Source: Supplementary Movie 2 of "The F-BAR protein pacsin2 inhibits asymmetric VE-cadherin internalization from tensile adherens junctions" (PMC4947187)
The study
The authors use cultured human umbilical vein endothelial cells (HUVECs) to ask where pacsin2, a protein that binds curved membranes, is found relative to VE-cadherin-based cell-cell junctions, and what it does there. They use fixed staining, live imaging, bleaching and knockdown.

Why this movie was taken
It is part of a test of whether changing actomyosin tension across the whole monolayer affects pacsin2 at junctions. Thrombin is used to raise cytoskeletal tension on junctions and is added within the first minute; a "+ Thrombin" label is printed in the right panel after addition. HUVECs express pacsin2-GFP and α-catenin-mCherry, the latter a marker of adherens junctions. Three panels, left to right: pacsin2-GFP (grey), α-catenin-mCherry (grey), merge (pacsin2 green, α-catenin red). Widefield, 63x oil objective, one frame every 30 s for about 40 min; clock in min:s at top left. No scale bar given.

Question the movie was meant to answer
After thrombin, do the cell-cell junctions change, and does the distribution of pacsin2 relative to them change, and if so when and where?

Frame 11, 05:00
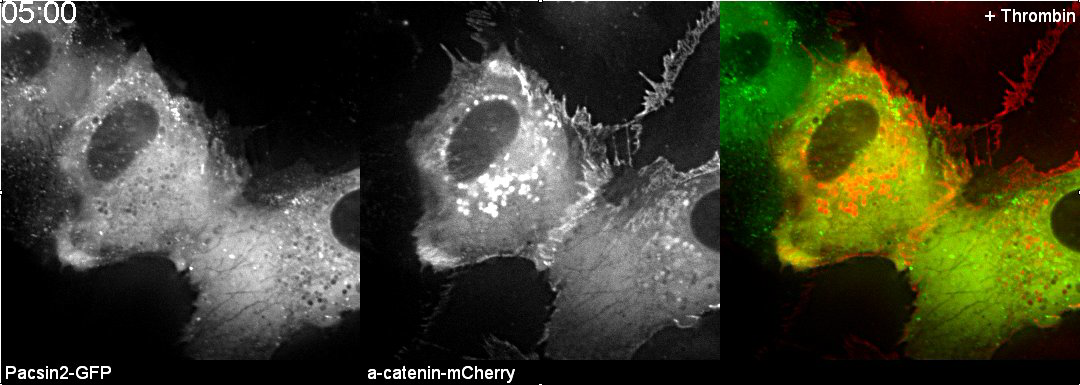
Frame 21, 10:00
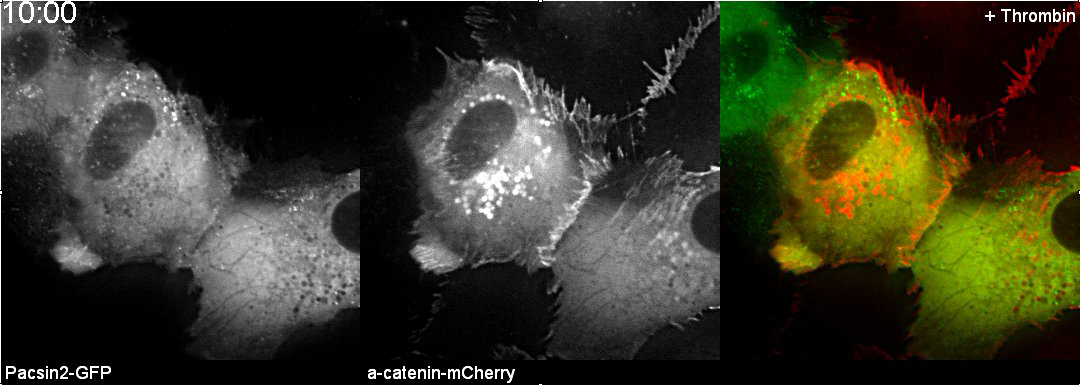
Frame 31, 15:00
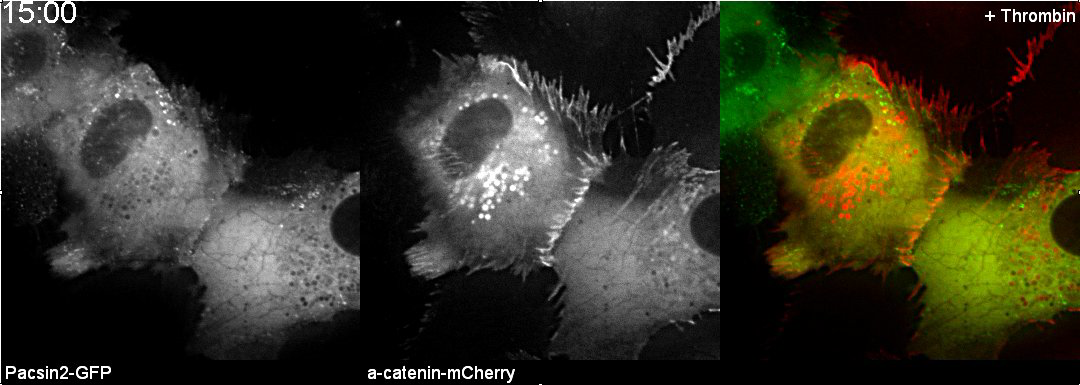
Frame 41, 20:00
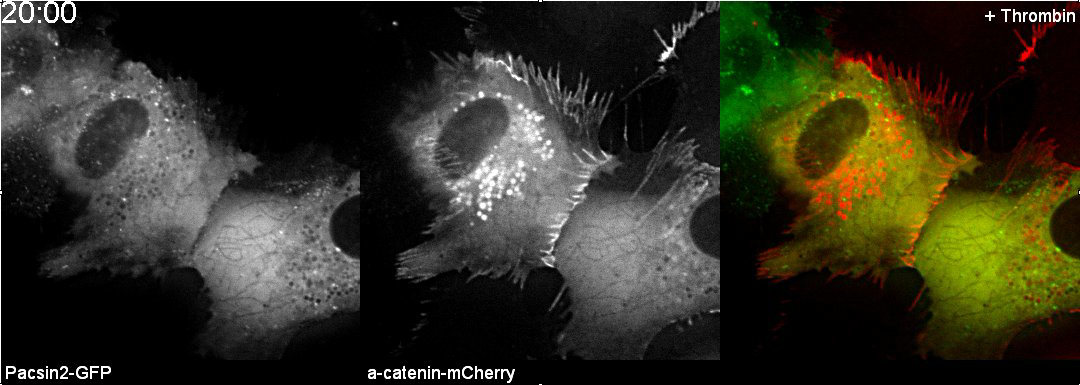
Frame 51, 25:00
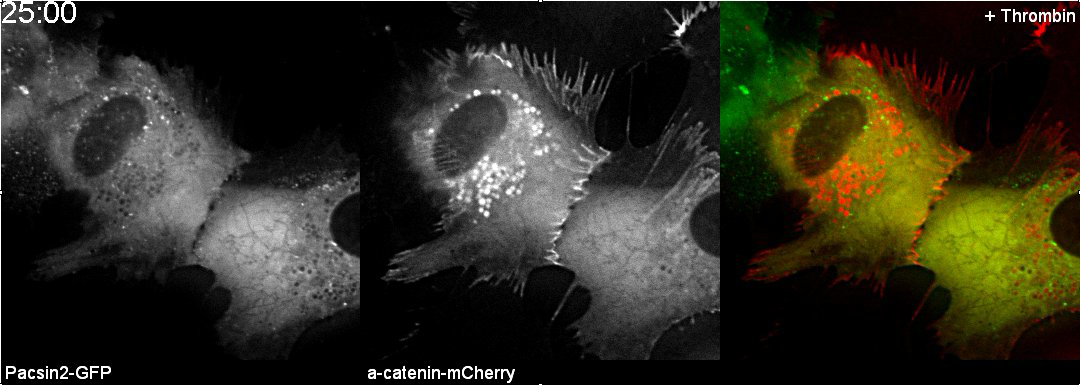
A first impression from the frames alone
One multicellular corner resists opening and keeps a spiky, pacsin2-bearing lobe. The summary says corners open first, but this corner stays attached to the end while two others gape. Here pacsin2 forms lace-like loops around dark spaces at 02:00-05:30, then a triangular lobe of the left cell projects between its neighbours, with puncta and small rings at its base through 39:30. A local protrusion or membrane overlap may be reinforcing the corner, with pacsin2 on its folds. Lower local load could equally explain its survival.

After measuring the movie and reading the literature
The corner said to survive actually opens
In this one thrombin movie, the three-cell meeting point thought to resist opening tears open from about 10-12 minutes; what lasts is a short two-cell contact on the gap's edge, and whether pacsin2 helps it last is untested.

The finding says one three-cell corner resists opening after thrombin, perhaps because a pacsin2-bearing lobe reinforces it. First, what cannot be settled: there is one corner in one thrombin movie, with no untreated control of it, force measurement, membrane marker, z-stack or pacsin2 loss, so no cause is tested.

The premise fails in that one case (1 of 1). At frame 1 the alpha-catenin mesh windows between left, right and upper cells are no darker than the upper cell; by frames 21-24 they are darker. A rounded gap grows from 39 px at frame 25 to over 7000 px, bordered below by the lobe tip, as the upper neighbour withdraws and leaves strands. In the still sheets the gap's black is easily taken for the dim upper cell (inference).

Order needs care. Deep, lasting holes in the left-right seam appear around frame 51, after the corner. But a shallow slit near the lower seam end is seen earlier, by frames 15-21, and recovers without reaching gap darkness. The lower corner cannot be ordered, because a dim cell there fades gradually. So 'before the deep seam holes' is supported, 'first of all' is not.

The structures are real. Pacsin2-GFP loops around dark spaces lie by an alpha-catenin plaque in frames 5-14; the plaque becomes a comb of fingers; the left cell's lobe extends farthest at frames 37-41 and then shrinks; a small ring sits at its base at frames 61-75. The two-cell contact under the lobe looks closed to the end, by eye only. The lower seam end also stays attached.

Does pacsin2 reinforce anything? Mean lobe GFP never exceeds 0.55 of the cell body. GFP texture follows alpha-catenin above a shifted-image null (r 0.38-0.52 against 0.11-0.18), as shared membrane or thickness would give. Against that reading: the match is moderate, already present at frame 1, and the brightest GFP spots exceed the alpha-catenin contrast. Local recruitment to folds therefore remains possible. One membrane-binding-dead pacsin2 cell makes a fingered lobe without thrombin, so recruitment of the tagged protein is not required for such a shape; endogenous pacsin2 may remain there.

The source paper reports fewer pacsin2-positive junctions after thrombin; Fig. 2 shows gaps beside combs with little pacsin2. A three-cell thrombin gap in HUVECs is published, as is the plaque-to-cluster sequence.

Verdict: an ordinary thrombin corner opening; the brief pacsin2 loops are an ambiguous single case.

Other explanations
1. Pacsin2 lobe reinforces the corner. Against: 1 of 1 corner opens; no bulk enrichment; the lower seam end also stays attached beside a dark area. For: the contact at the lobe stays closed by eye while holes open in the seam below. Reinforcement of the two-cell contact is untested. 0.05.
2. Lower load spares the two-cell contact. For: upper neighbour has left. Against: fingers there become long and straight, suggesting load. Force not measured. 0.2.
3. Real curvature-driven pacsin2 recruitment to folds or ruffles in the lace. For: GFP contrast exceeds alpha-catenin contrast. Against: no bulk enrichment; membrane-binding-dead R50D-GFP also gives streaks correlated with alpha-catenin in a lobe (r 0.32-0.39, one inset). 0.35, not excluded.
4. Focus or compression artefact. For: jump between frames 1 and 2. Against: loops followed across frames 5-14 with stable sharpness. 0.05.

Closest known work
Nearest: PMC4320108 (passages read): HUVEC, thrombin, gap at a junction of three cells after actin recoil; lamellipodia overlap neighbours and protrude less after thrombin. Same: three-cell gap, overlap. Differs: actin and VE-cadherin, no pacsin2. Left as new: only the brief pacsin2 loops, one case.
PMC7815704 (passages read): overlapping lamellipodia form VE-cadherin plaques which then cluster; no pacsin2 seen in passages read.
PMC4947187 (source): pacsin2 at trailing ends of FAJs, less after thrombin; no corner analysis found.
PMC2845098: discontinuous junctions attached to stress-fibre ends; no corners or pacsin2 in passages read.
PMC10870174: model of two- versus three-cell junction opening; note it finds two-cell junctions more permeable under random normal loads alone. No pacsin2.
PMC8110786: later pacsin2 paper; term search returned only references.

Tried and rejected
Fixed-threshold gap area was confounded by fading of the upper cell; replaced by lamella-referenced area and comparison with the upper cell. My first idea that mesh windows were already holes at frame 1 was rejected. My earlier wording that seam holes were absent until frame 45 was too strong: a shallow slit appears by frames 15-25 and recovers. Gap count under the lobe too noisy; lobe tip after frame 57 merged with the right cell. Corner puncta fall 33 to 18, whole field 622 to 422: not clearly specific. Timing of the lower corner not resolvable.

